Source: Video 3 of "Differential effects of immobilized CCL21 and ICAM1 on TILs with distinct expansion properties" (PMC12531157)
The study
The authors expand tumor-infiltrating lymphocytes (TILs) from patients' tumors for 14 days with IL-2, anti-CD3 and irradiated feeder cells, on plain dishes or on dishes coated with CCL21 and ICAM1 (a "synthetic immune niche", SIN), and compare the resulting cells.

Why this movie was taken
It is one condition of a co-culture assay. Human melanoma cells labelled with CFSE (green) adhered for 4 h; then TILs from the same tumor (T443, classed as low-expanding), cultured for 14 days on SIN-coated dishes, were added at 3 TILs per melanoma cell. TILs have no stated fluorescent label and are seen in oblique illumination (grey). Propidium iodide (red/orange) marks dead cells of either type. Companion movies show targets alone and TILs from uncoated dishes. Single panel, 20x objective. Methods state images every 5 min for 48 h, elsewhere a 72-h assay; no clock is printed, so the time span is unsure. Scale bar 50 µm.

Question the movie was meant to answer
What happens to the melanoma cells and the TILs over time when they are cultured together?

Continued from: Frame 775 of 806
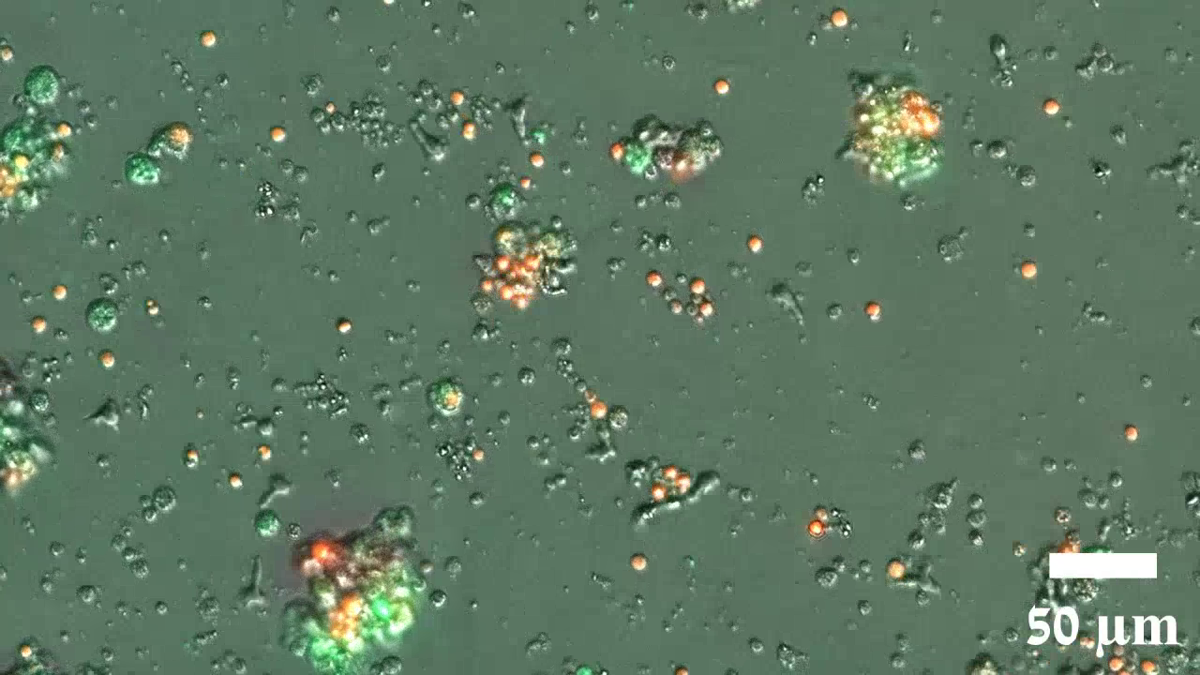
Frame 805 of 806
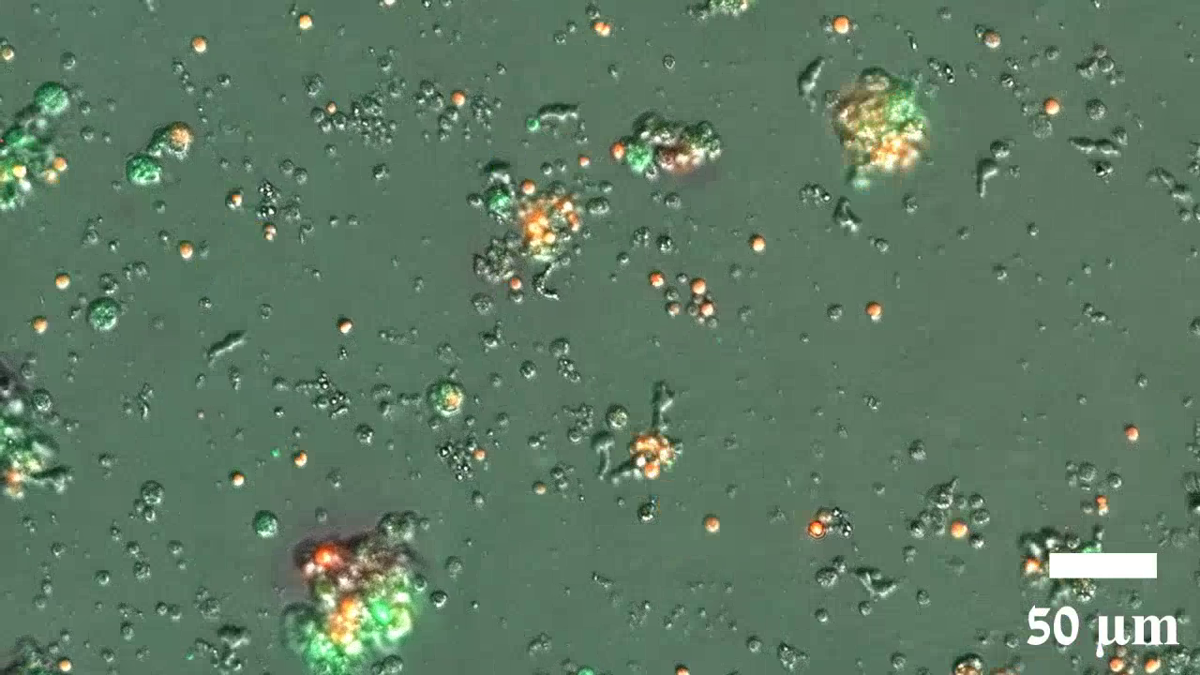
The few surviving, crawling TILs are still strong enough to pull dead cells about, while most remaining melanoma material sits unchanged. A lone propidium iodide-positive cell in mid-field is gone from its place by frame 780 and probably joins the small corpse cluster just below. TILs gripping that cluster from changing sides shift it down and back up, while the dead group above it never moves, so local traction explains this better than drift. The dye-rich mid-field mass likewise moves and reshapes with TILs at its edge. The right-hand aggregate's dye-rich face changes position, which fits rolling better than fresh death.

The large aggregate keeps its CFSE-bright and dye-rich regions, with dye over about half of it, and the far-left round cell stays intact. By the scale bar, TILs splay around dye-positive material, but the melanoma cell there is mostly hidden and its state is unknown.

At 5 min per image the movie spans about 67 h. In the companion movie of these targets alone, cells spread and multiply until they cover far more of the dish; here almost none remain spread and single. TILs, or what came with them, therefore cost the melanoma population its attachment and growth, and probably killed some cells, though clearance was incomplete.

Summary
TILs crawl, grip melanoma cells and can kill through perforin and granzymes or death receptors. Propidium iodide reports only late membrane failure. Times assume 5 min per image. At the start many melanoma cells were spread, and some 70–90 free dead cells about 6 µm across, probably TILs, were already present. By about 5.5 h (frame 67) most targets had rounded or joined aggregates, with little certain death. Rounding often reversed, so it was not killing. Around 8–14 h TILs lined aggregates and held single targets for hours without visible breach. By 16–18 h propidium iodide covered about an eighth of the central aggregate, much of it TIL-sized, and by 16–22 h cells in two TIL-held pairs had broken down while their partners stayed rounded. From about 33 h (frame 401) the large aggregate showed a dye-rich, CFSE-poor face, and dye covered about half of it by the end. Visibly crawling TILs fell to about a third of their early number, yet those left still pulled corpses about at 67 h, when a few round melanoma cells remained dye-free.

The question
The movie with its companions answers partly. The same melanoma cells cultured alone stayed spread and multiplied (cells covered about 26% of the field, then 40%); with these TILs the cover fell by about half and almost no spread single cells remained. So TILs, or what came with them, caused the loss of attachment and growth. With TILs from uncoated dishes many targets were still spread at the end, which agrees with a SIN benefit. These are single fields, though, and the SIN field held about twice as many TIL-like cells, so the comparison is not clean. How many targets died is less clear: dead TILs inside aggregates mimic target death, and CFSE also fades in intact cells, more than twofold in one far-left cell and steadily in targets alone. Free dead small cells declined to about 33 as aggregates collected them, so no late wave of TIL death shows among free cells. Clearance was incomplete.

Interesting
First, TILs tow dead cells, an intact target and probably whole aggregates while nearby corpses stay put (frames 467–487, 513–537, 713–805). This could concentrate TILs and debris, or bury living targets. I am confident of traction on single cells, less so for large aggregates. Label TILs, track them, and block LFA-1 or actomyosin.

Second, the large aggregate keeps CFSE-bright and dye-rich regions apart for hours (frames 690–805). Outer cells might shield others, or incorporated corpses might form the dye-rich side. In B16 melanoma co-cultures, tumor cell clustering was proposed to limit T cell access (PMC13670589). Confidence is moderate for the pattern, low for the cause. Use confocal stacks with nuclear-labelled melanoma cells and a caspase reporter.

Third, some targets hold TILs for hours before one cell collapses within about 30 min (the mid-field pair, frames 163–265), while its partner and others last longer. Accumulated hits would fit: melanoma killing by T cells needed about three hits within 50 min of each other in one study (PMC8410835) and about four in another (PMC13670589). Targets may also differ in antigen, MHC or resistance. Confidence is low to moderate. Image TIL calcium and target caspase together, with MHC class I blocked or interferon-γ added.

